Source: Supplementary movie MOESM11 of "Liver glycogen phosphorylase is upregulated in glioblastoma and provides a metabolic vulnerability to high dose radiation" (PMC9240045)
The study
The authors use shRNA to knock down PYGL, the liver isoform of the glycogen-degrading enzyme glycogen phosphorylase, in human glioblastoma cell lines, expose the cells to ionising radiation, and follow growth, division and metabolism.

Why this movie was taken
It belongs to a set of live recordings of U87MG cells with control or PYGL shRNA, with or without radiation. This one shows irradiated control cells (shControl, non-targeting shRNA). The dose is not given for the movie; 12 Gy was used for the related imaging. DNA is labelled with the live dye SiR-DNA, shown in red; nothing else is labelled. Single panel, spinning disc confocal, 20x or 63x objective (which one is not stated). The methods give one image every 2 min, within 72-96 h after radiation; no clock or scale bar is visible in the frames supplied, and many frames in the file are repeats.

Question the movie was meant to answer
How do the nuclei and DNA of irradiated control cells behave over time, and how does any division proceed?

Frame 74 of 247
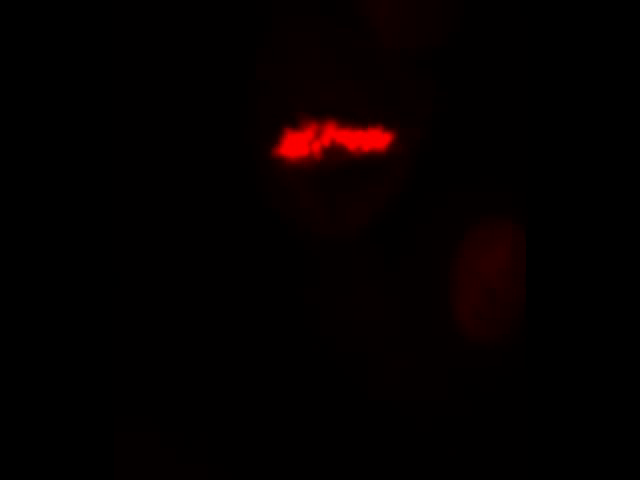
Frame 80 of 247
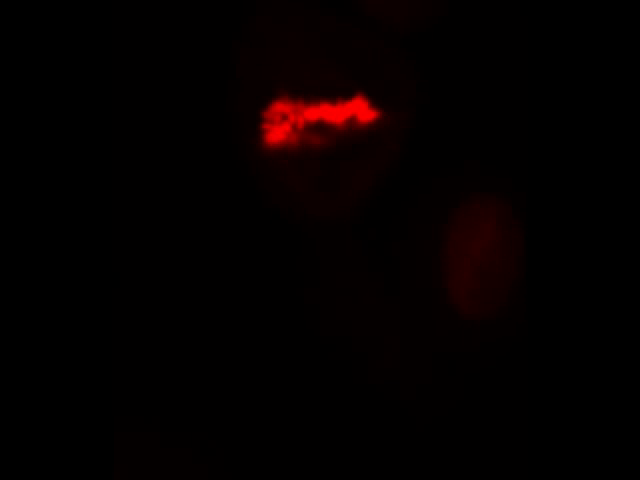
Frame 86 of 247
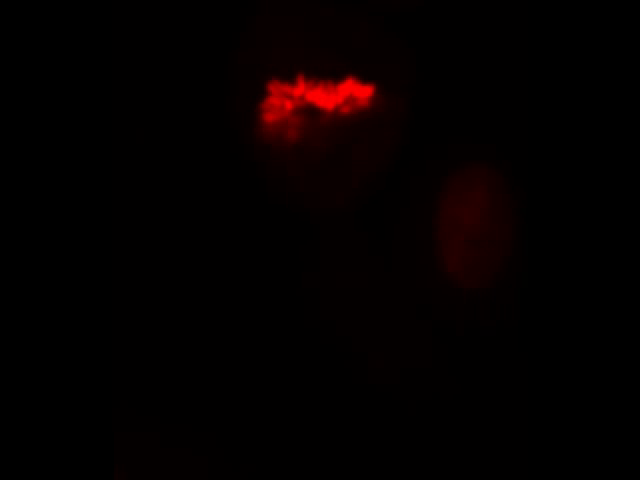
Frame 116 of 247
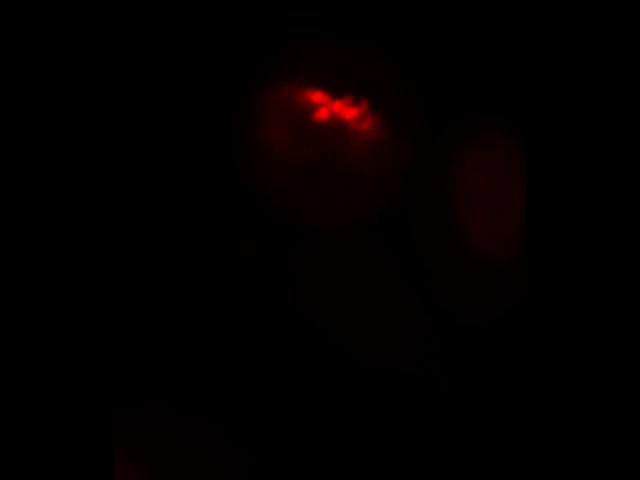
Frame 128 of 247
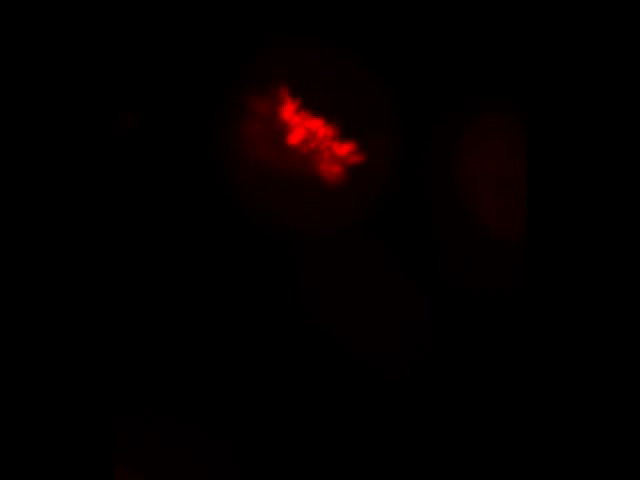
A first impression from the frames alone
A blurred chromatin mass seems to follow one end of the plate for about 100 frames and may become the late polar cluster. Seen: a dim fringe appears at one plate end at 80-100. Haze lies on that side at 113-139, and a blurred tail remains at the same end at 146-159 after the plate has turned. A faint patch lies near that end at 172, and a small cluster of short rods sharpens there at 176 before joining the neighbour-side group. Inference: one arm of a branched plate, or a set of chromosomes near a third pole, may have been hidden above or below the slice since about frame 80. This would date the abnormal geometry well before the second arm appears at 159. Identity is not tracked continuously, and the haze partly overlaps ordinary cytoplasmic signal.

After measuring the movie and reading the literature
Blurred DNA beside plate before three-way division
In one irradiated glioblastoma cell, some of the lined-up chromosomes lay outside the imaged slice for about 20 minutes before the cell split three ways, but a tilted flat plate can explain this and the blur cannot be followed into the small cluster seen later.

What could not be tested, and what went against the finding, comes first. No z-planes, spindle or pole label exist, so a hidden arm cannot be seen directly. The flat-plate test went against an early abnormal geometry, and the blur does not keep to one end.

The movie shows one irradiated control glioblastoma cell forming a compact plate, turning and dividing into three chromatin groups. Images repeat about six times in the file, so "100 frames" is about 19 images, roughly 36 minutes at the stated interval.

The haze is real. In the plate's frame it lies on one face in 10 of 10 sampled images from 82 to 136 and is absent at 52-76. In-focus plate signal falls by about two thirds by 118 and largely returns at 130, while mid-level signal rises. This is plate chromatin moving out of and into the slice, not cytoplasm or bleaching. Formed plates in MOESM12 and MOESM13 lack it: quadrant spread 2-9 grey levels against 32-51 here. MOESM10 is clipped and MOESM14 cannot be measured.

It does not follow one end throughout. The away end is brightest in 8 of 10 images; the two ends are equal at 118 and reversed at 124. The haze reaches background at 154, while signal appears at the opposite end and face. The reader's refutation test, haze moving between ends, is thus partly met. A tail remains at the away end to 166, and a patch at 172 plausibly becomes the cluster at 178, but this may be the out-of-focus end of an anaphase set.

I first took the end bias as evidence for a bent or branched plate. A simulated flat elliptical plate, tilted obliquely, gives the same bias (2.3-fold) off-centre and the same diagonal pattern as at 142-148 when the slice is central. Only a round disc fails. Tilt plus a shifting slice therefore suffices, about 0.65. The reversal at 124 and the loose rods at 82-88 are not explained by that model alone, so an early arm stays possible at about 0.2. The three-way outcome itself is seen; its cause, any link to radiation, and when a third pole formed are untested.

The paper labels this kind of movie mitotic catastrophe and shows its first frame; I found no account of geometry. Shape-changing plates before multipolar division, with the same warning about Z rotation, were reported in PMC2289843. Little is new: the haze is best read as an effect of viewing one slice.

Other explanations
1. Branched plate or third arm present since about frame 82 (about 0.2). For: the cell later divides three ways; rods spread at one end at 82-88; the arm at 160-166 is separate. Against: the end bias is explained by a flat tilted plate; the later arm is at the opposite end and face from the haze; haze covers the whole face at 118 and favours the other end at 124.
2. Simple bend or twist of a two-pole plate (about 0.15). For: uneven haze, opposite-end signal at 142-148. Against: not needed.
3. The haze mass becomes the frame-176 cluster (about 0.15, separate question). For: tail at the same end at 142-166, then patch at 172 and cluster at 178. Against: haze at background by 154; end reversal at 124; the haze face becomes the left side while the cluster joins the right-hand group. The cluster may be the out-of-focus end of the right-moving anaphase set.
4. Cytoplasm, bleed, saturation, compression or repeated frames (under 0.05). Against: one-sided, absent at 52-76, and matched by loss of plate signal.

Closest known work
Nearest: PMC2289843 (opened). H2B-GFP time-lapse of multipolar mitoses in HEK293: long metaphase, plates that switch polarity, three or four daughter nuclei, and the authors' own warning that rotation in Z could mimic switches because time-lapse was two-dimensional. Same: changing plate shape before multipolar division and the same single-plane ambiguity. Differs: no radiation, other cell line, no haze measured. What is left as new here is only one irradiated U87MG example with the haze measured.
PMC2719800 (opened): multipolar prometaphases mostly become bipolar before anaphase. Differs: colorectal cells; this cell ends tripolar.
PMC9865596 (opened, passages): X-irradiated U-87 forms multinucleated giant cells; no plate geometry in the passages read.
PMC4930206 (abstract only): radiation induces extra centrosomes in mouse neural progenitors; possible upstream cause, untested here.

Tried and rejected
My first reading, that end-biased haze shows a non-flat plate, was rejected after simulation. The adaptive-band measure was unreliable at 112-124, where the mask shrinks; replaced by a fixed-size measure at three thresholds. Neighbour-nucleus brightness as a bleaching control was rejected because that nucleus leaves the crop. The first MOESM12 segmentation caught several nuclei; redone in a window. Peak tracking from haze to cluster failed: no separate peak lies at the away end between 142 and 166, only a tail.

